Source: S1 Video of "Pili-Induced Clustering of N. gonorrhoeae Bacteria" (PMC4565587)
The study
The authors film N. gonorrhoeae, bacteria that usually have a dumbbell shape of two merged spheres (a diplococcus), on glass or plastic. The cells cannot swim but move over surfaces by extending and retracting thin filaments, type IV pili. The authors measure where the cells are and how they move, and compare this with a mathematical model.

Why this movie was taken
It is the representative recording of the basic experiment. The cells are apparently wild-type strain MS11 (the caption names no mutant), in DMEM medium without CO2, spun down onto the surface before filming. The caption says plastic; the text cites the movie alongside data from glass, so the surface is uncertain. Single panel, transmitted light, greyscale with a relief look (the paper names DIC for glass); no fluorescent marker. Time zero is set once the sample has thermally equilibrated, about 30–40 min into observation. The printed clock runs from 0 to 147 min. Scale bar 20 µm.

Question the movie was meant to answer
How do the positions, movement and arrangement of the bacteria on the surface change, if at all, over about two and a half hours?

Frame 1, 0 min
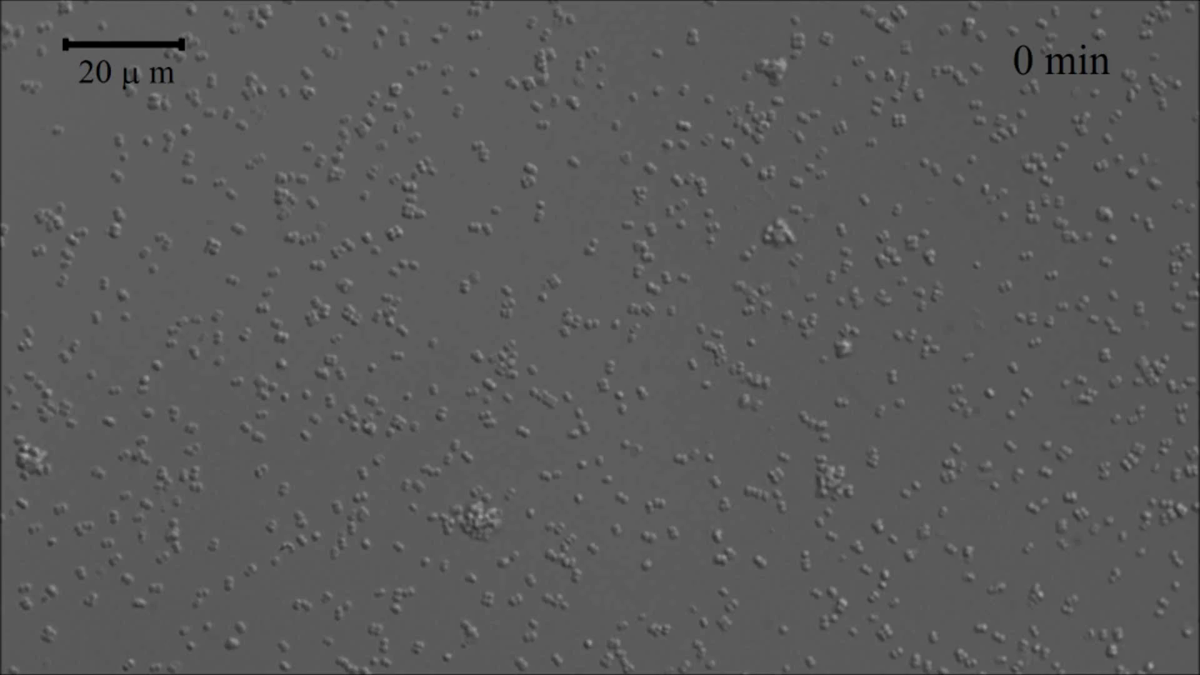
These gonococci live as diplococci, two spheres joined across a division plane, and each cell moves by casting out type IV pili. From other work, each pilus is a polymer of the pilin PilE that the motor ATPase PilF extends; its tip or shaft sticks to a surface, and PilT then disassembles it from the base, pulling with forces of about 100 pN or more. Several pili pulling in different directions produce a tug-of-war, so the cell twitches along in short, persistent runs. Pili also bind pili on neighbouring cells, so the same machinery can draw cells together into microcolonies. The experiment asks whether this pulling, with any growth that DMEM without CO2 allows, reorganises a population spun onto a flat surface.

At the start, the population is mostly dispersed: several hundred bacteria lie as single diplococci or in loose pairs, foursomes and short strings, with cell-sized gaps between them. Some tight foursomes are probably dividing pairs, though others may have met by crawling. A few compact clumps, under 10 µm across and apparently several cells thick, already exist; they may have formed during the 30–40 min of equilibration or survived from the inoculum. Pili are too thin to resolve here, and one frame cannot show movement.

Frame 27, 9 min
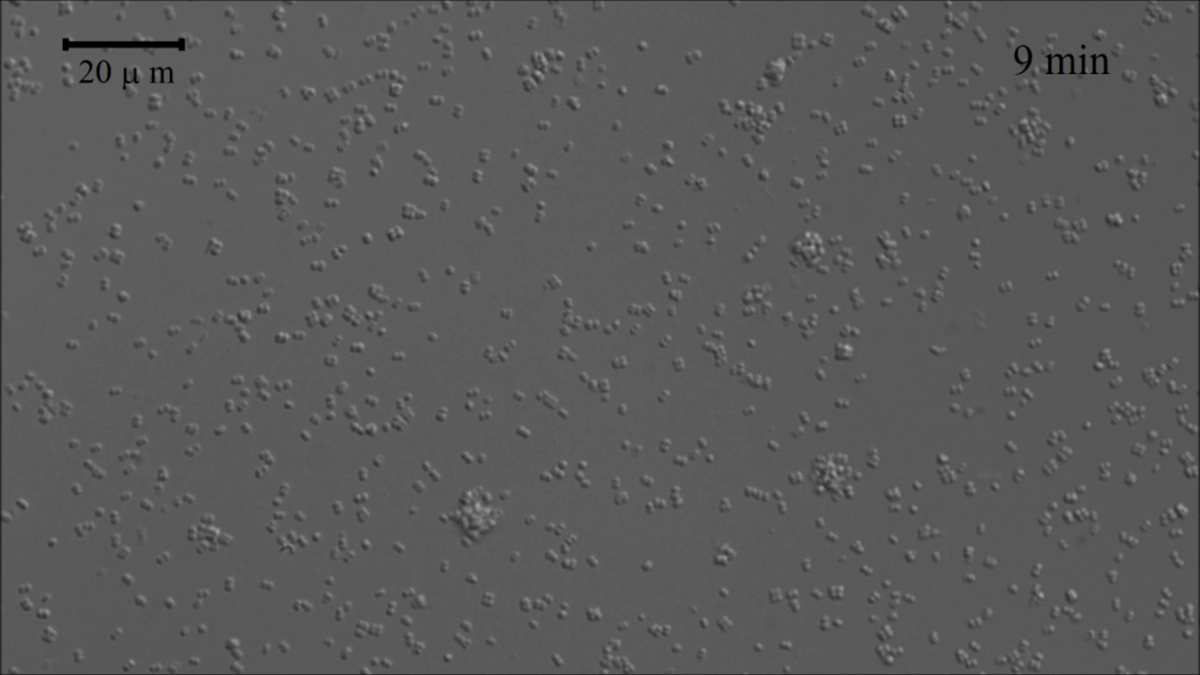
The gonococci are crawling and beginning to gather into microcolonies. Loosely scattered cells near the upper right have become a compact cluster about 6 µm across, and another cluster of similar size has appeared at lower left. Nine minutes is too short for division to build these (doubling takes roughly an hour in good medium), so cells must have been brought together, probably by pili binding neighbouring pili and retracting.

Clumps also move as units: the upper-central one shifted about 6 µm, mostly within the first 3 min, and looks larger, perhaps by capturing cells. The left-edge clump crept outward, was half out of the field at 6 min and is now gone, so it left the field. The new lower-left cluster more probably came from a loose gathering that stood about 11 µm away at 6 min.

Motility is uneven. About two thirds of the dispersed cells have changed position, while a short string and a foursome near the centre barely moved, perhaps firmly adhered, poorly piliated, or held by balanced pulls. Images 3 min apart are too sparse to follow individual crawling paths.

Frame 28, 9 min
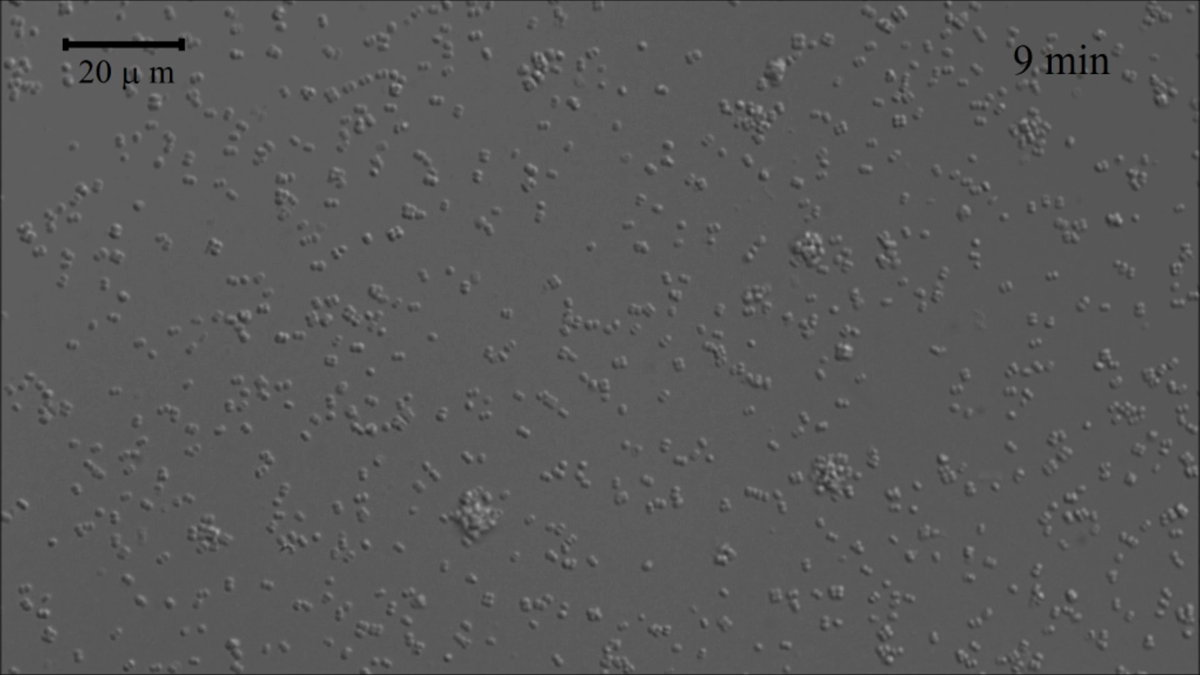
The gonococci have not changed, because no biological time has passed: the clock still reads 9 min and every diplococcus, string and microcolony sits exactly where it was. This is the same exposure repeated, so it does not mean the cells have paused. Living cells that crawl by pili would be expected to show at least small shifts over any real interval.

The still does show the state the population has reached. The largest lower-central microcolony is packed and apparently several cells thick in the middle, with individual diplococci at its rim, one protruding on a short stalk of cells. That shape would fit cells being drawn in by pilus retraction, though a single moment cannot show whether they are joining, leaving or dividing there. Around it most cells remain single, paired or in short strings, so aggregation is still at an early stage.

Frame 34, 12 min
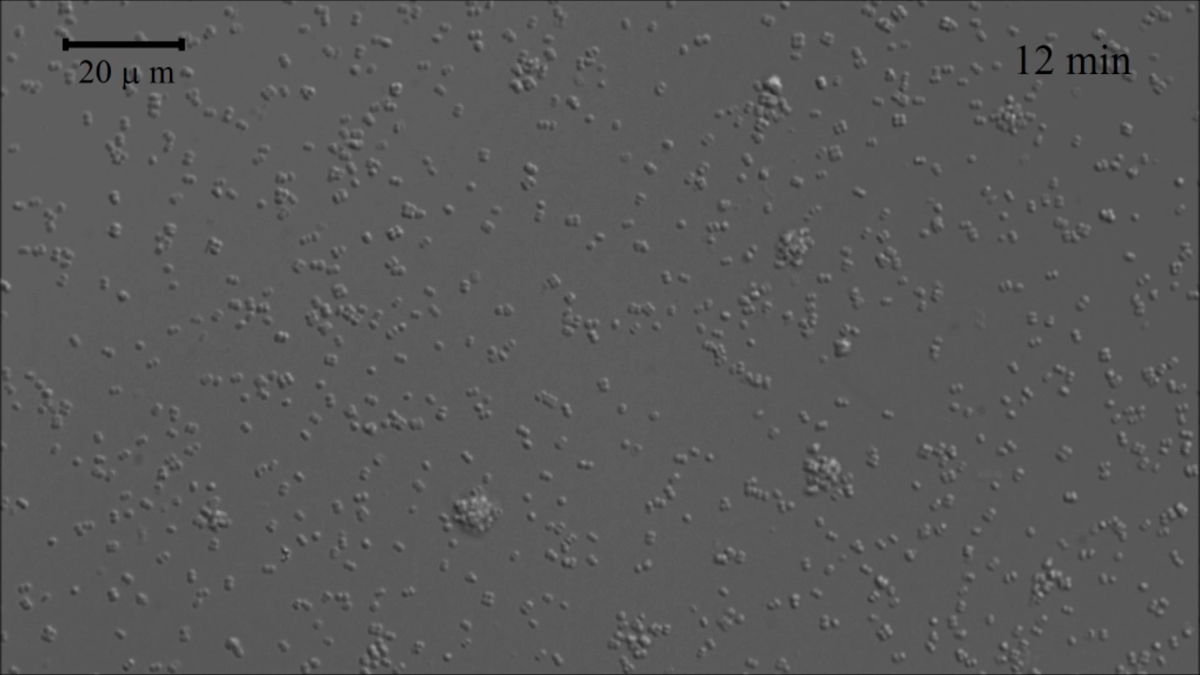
The gonococci are still aggregating, and whole microcolonies now merge. In the upper centre, a small raised clump and a looser cluster about 8 µm away have become one elongated microcolony, with the raised part still visible at one end. Pili probably bridged the gap and pulled them together. The incomplete rounding suggests a recent merger in which the cells have not yet rearranged.

Other clusters travelled 3–4 µm as units, including the upper-right one and the one right of centre, which probably took in some of the cells beside it. The large lower-central microcolony stayed put, perhaps because many opposing pili largely cancel. New compact groups stand at lower right and along the bottom edge, though the latter may have crept in from outside the field.

Aggregation is not one-way: the lower-left cluster looks smaller, and a loose group beside it has mostly dispersed, suggesting that pilus contacts break as well as form. Some foursomes and the curved string near the centre have still barely moved, so uneven motility persists.

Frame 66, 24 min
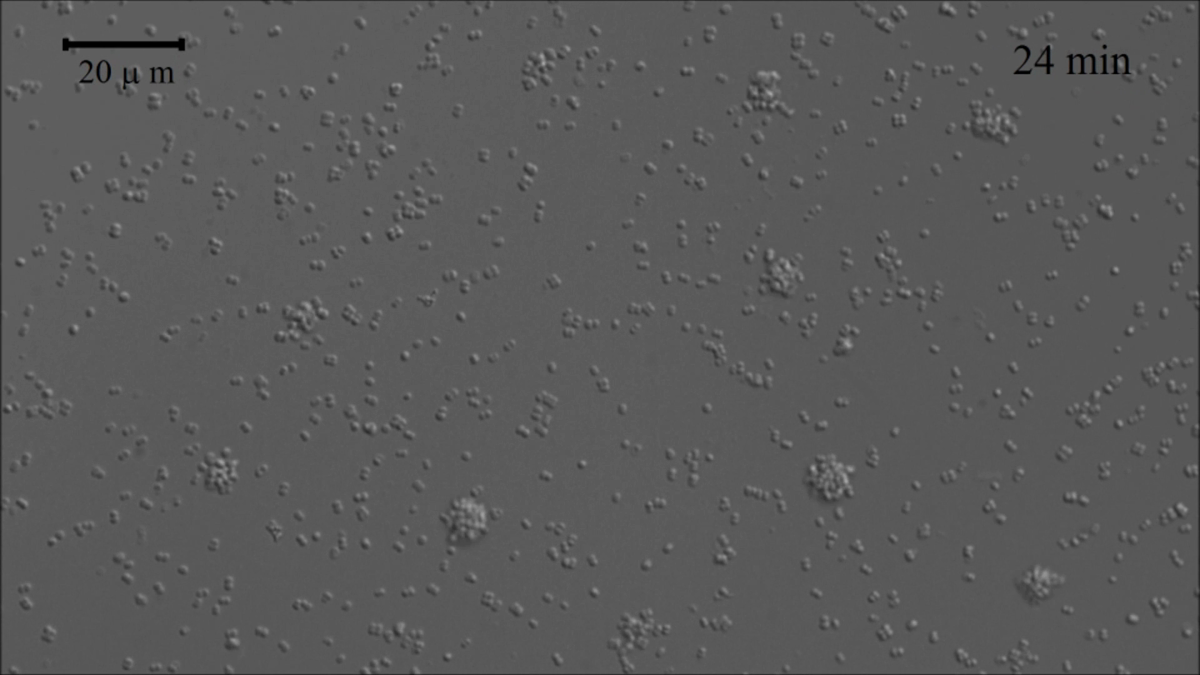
The gonococci are now pulling loose gatherings into compact microcolonies. The merged upper-central microcolony first came apart again: at 15 min its raised part, with some cells attached, stood about 4 µm from the looser remainder. The two had rejoined by 18 min and are now much rounder, so the first bond between clusters is reversible and more links probably secured the second. The lower-central, right-hand and lower-right microcolonies have also become rounder or tighter. Continued pilus binding and retraction between cells would make a microcolony behave somewhat like a liquid drop, as reported in other work. In the left-central region, a loose group condensed within about 6 min into a cluster, now roughly 6 µm across.

Whole microcolonies still wander. The one right of centre was compact at 18 min, then shifted about 6 µm toward a loose group below it and looked more open; it has since partly returned and tightened. It probably took in those cells. The lower-left cluster moved out and back, as expected if the balance of pulling pili keeps changing.

The cluster at bottom left has opened into scattered cells, so assembly remains reversible. The small raised clump near centre right and the curved string have stayed anchored, and many diplococci remain dispersed.

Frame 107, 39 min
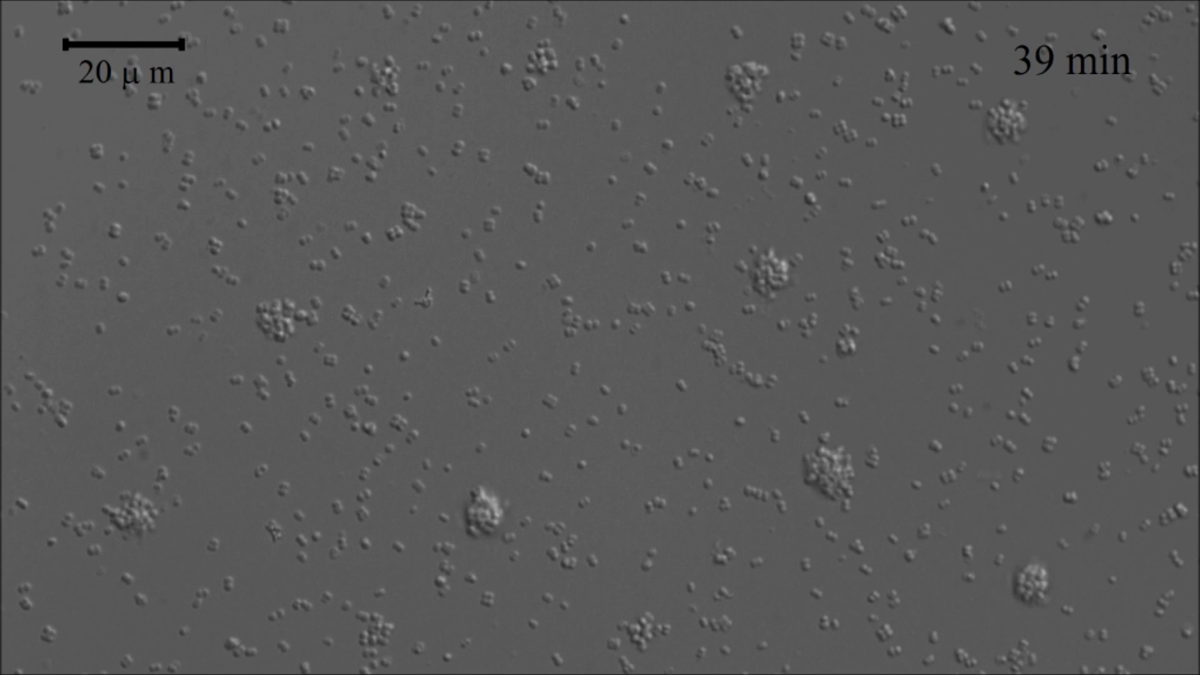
The gonococci keep condensing: loose groups at upper left and toward the bottom left have become new compact clusters, so the aggregate that had opened near the bottom has a successor. Dispersed cells look sparser, suggesting recruitment rather than growth alone. The upper-right and left-central microcolonies have rounded up, and the lower-right one has become tighter and apparently taller, consistent with continuing cell-to-cell pilus retraction.

At 27 min a thin, folded sheet with threads, about 40 µm across, surrounds the right-of-centre colony and the one below it, and one thread reaches the former's edge. It is gone by 30 min and the curved string beneath it has not moved, so it probably was extracellular material drifting just above the cells without gripping them. Its composition is unknown.

Motion comes in bursts. The lower-left microcolony travelled about 11 µm within 3 min and about 7 µm more by 30 min, then nearly stopped. This net speed, under 0.1 µm/s, is well below single-pilus retraction (about 1–2 µm/s in other work [PMC3691265]), so opposing pulls probably cancelled much of the force until one side briefly won.

Small contacts still break: a ladder-like group near the centre largely came apart within 3 min, whereas the curved string and a nearby short row stayed put, implying firmer adhesion or balanced pulling.

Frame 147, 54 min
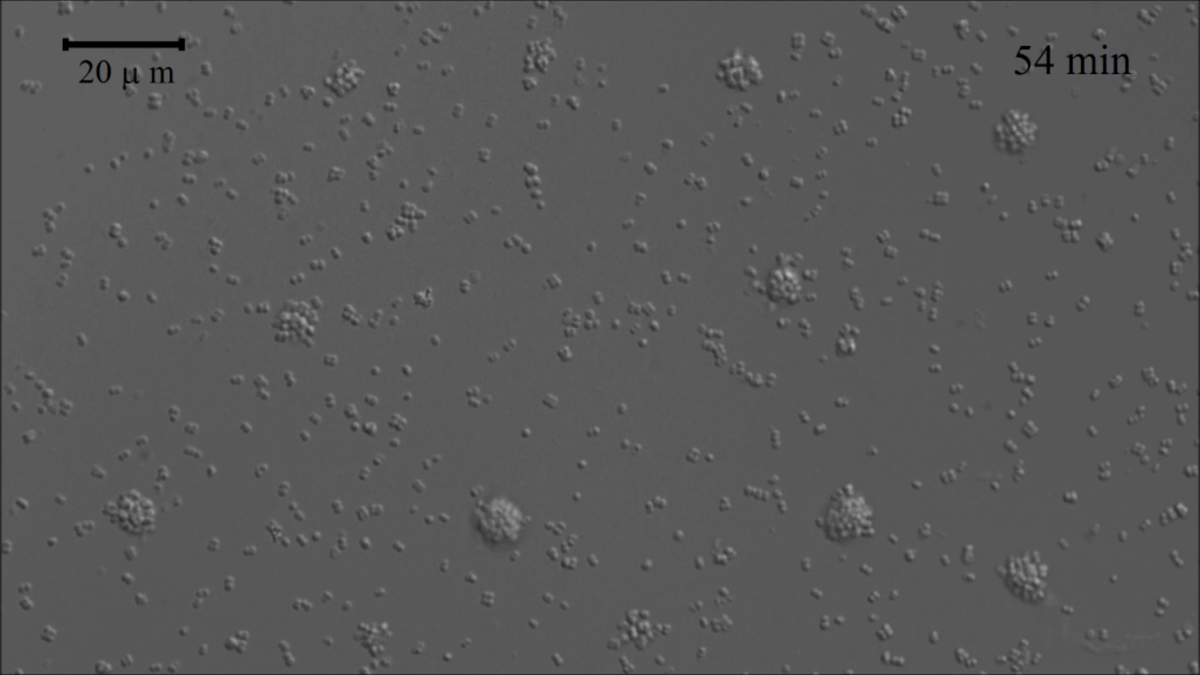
The gonococcal microcolonies are now mostly consolidating, with no mergers visible among the large ones. The lower-central colony has become rounder and broader as a few cells beside it disappeared, so it probably captured them, although over 15 min division may also contribute. The lower-left colony has rounded without relocating, and the upper-left one has tightened while shifting about 7 µm.

The lower-right colony acquires an extracellular strand. Absent at 42 min, it appears at 45 min as a faint ribbon about 20 µm long, running from the colony's edge across the surface toward the bottom of the field, and it is still there at 54 min. The colony, which had loosened at 42 min, wanders 3–5 µm per step while the far part of the strand stays put, so the material sticks to both cells and surface. Released DNA is one candidate, since this strain is known to secrete it [PMC4207684], but vesicles, lysis products or drifting debris would also fit.

Other large colonies still move in bursts: the one below and right of centre stayed put until 42 min, jumped about 8 µm by 45 min, then shifted aside and back. Such reversals fit a changing balance of pilus pulls.

Above the lower-right colony, dispersed diplococci gathered into a cluster of several cells by 51 min but had separated by 54 min. Small groups, with few pilus links, may come apart easily, whereas large ones persist. The curved string remains anchored.

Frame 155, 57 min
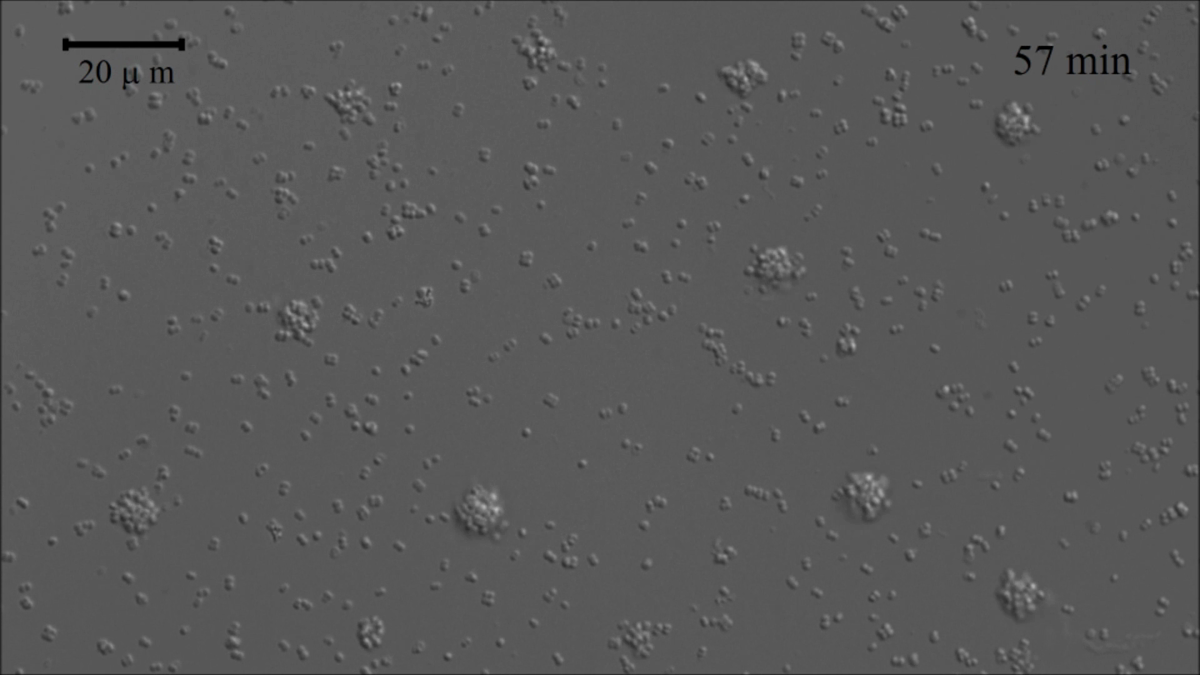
Several large gonococcal microcolonies move as whole units in this 3 min interval, each in its own direction. The lower-central colony and the one below and right of centre shift about 4 to 5 µm, while the lower-right, upper-left and right-of-centre colonies move about 3 to 4 µm. Because the curved string, small raised clump and left-hand colonies hold still, flow or stage drift cannot explain this; each colony is probably following the net pull of its own surface-bound pili.

Movement also reshapes colonies: the one below and right of centre becomes rounder and apparently taller, while the right-of-centre colony broadens and probably draws in adjoining cells. The former leaves a diplococcus or two near its old edge, perhaps because their grip on the surface outlasted their links to the colony.

Small groups keep exchanging members. Additional cells join three nearly stationary diplococci right of centre, and another group gathers near the upper-right colony, while the compact group at upper left of centre opens into a looser row.

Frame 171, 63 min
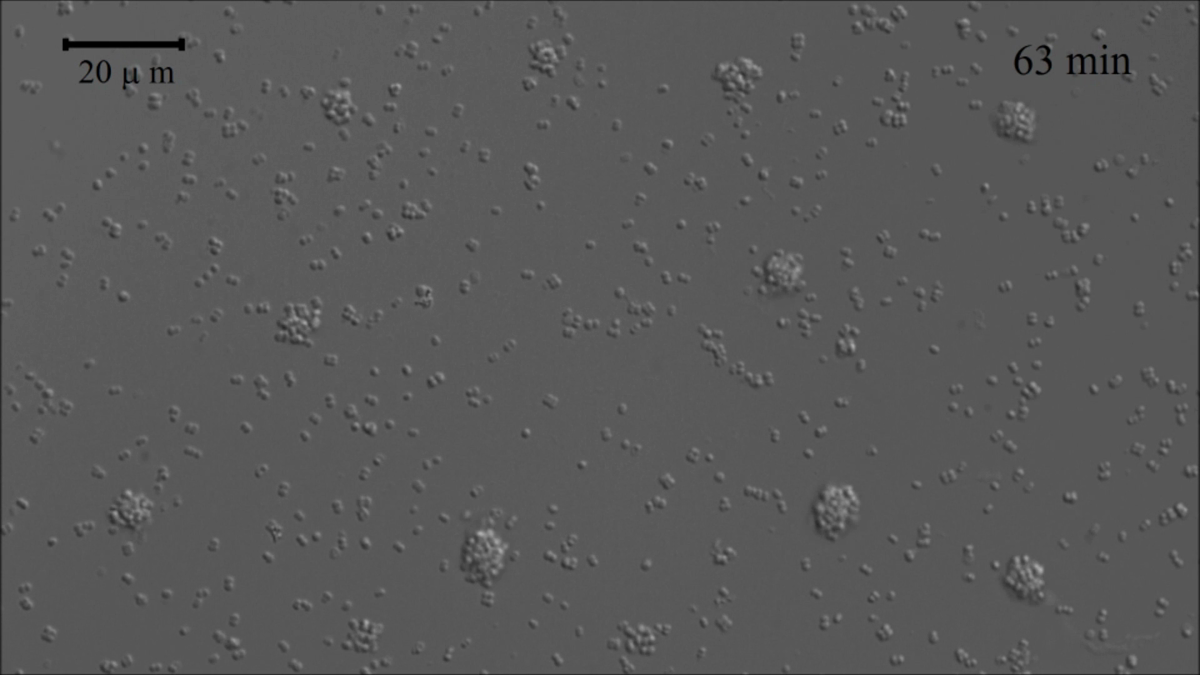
The large gonococcal microcolonies stay intact but still crawl in bursts, taking turns. The colony below and right of centre travels about 5 µm by 60 min, then nearly stops. The lower-central colony does the reverse: it barely moves until 60 min, then shifts about 7 µm by 63 min. It ends stretched along its path, with a few cells protruding in front and others scattered behind. Pili gripping at the leading side probably pull it faster than the colony can round up again; meeting new cells ahead could also lengthen it.

The left-central colony spreads sideways and then returns, while the right-of-centre and upper-left ones tighten, so continued pulling remodels colonies even without much net travel.

Small groups remain fragile. The one near the upper-right colony compacts by 60 min but has split by 63, and the group that had gathered around three diplococci right of centre has largely dispersed. These reversals support the idea that few pilus links cannot hold. The curved string and small raised clump remain anchored.

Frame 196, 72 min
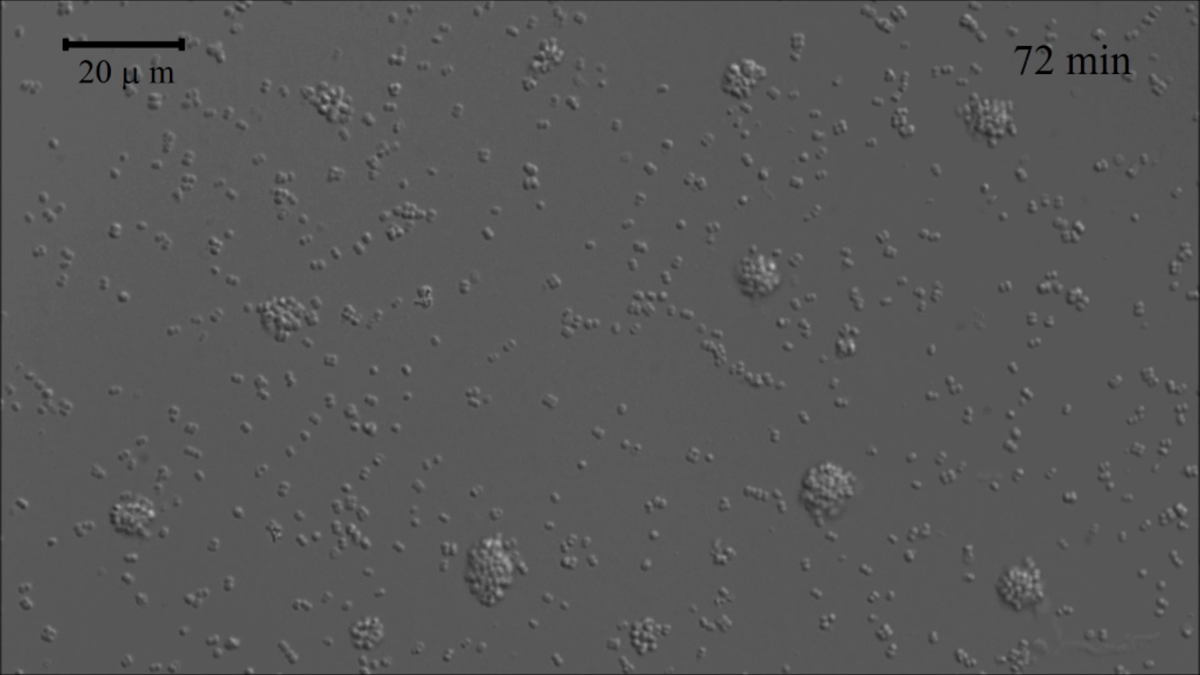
Surface pulling and cell-to-cell pulling still compete in the gonococcal microcolonies, which spread or round up as they crawl, without merging. The upper-right colony, compact at 63 min, moves about 4 µm and opens into a broader, looser patch, probably because surface-bound pili stretch it faster than internal pili gather it in. The right-of-centre colony covers a similar distance, mostly after 69 min, and ends rounder. The lower-central colony draws in its protruding cells but stays elongated, so its relaxation is slow or still opposed.

The colony below and right of centre jumps about 4 to 5 µm by 66 min and uncovers two diplococci at the same spots where two stood at 57 min. They apparently kept their grip on the surface while the colony moved over them and off again, so even direct contact does not guarantee recruitment. The colony becomes broader and rounder, then edges back by 72 min until its rim reaches one of them.

Two loose groups along the bottom have tightened, and another is gathering between the lower-left and lower-central colonies. On the right, a short row assembles by 66 min and separates by 69. The curved string and small raised clump remain anchored.

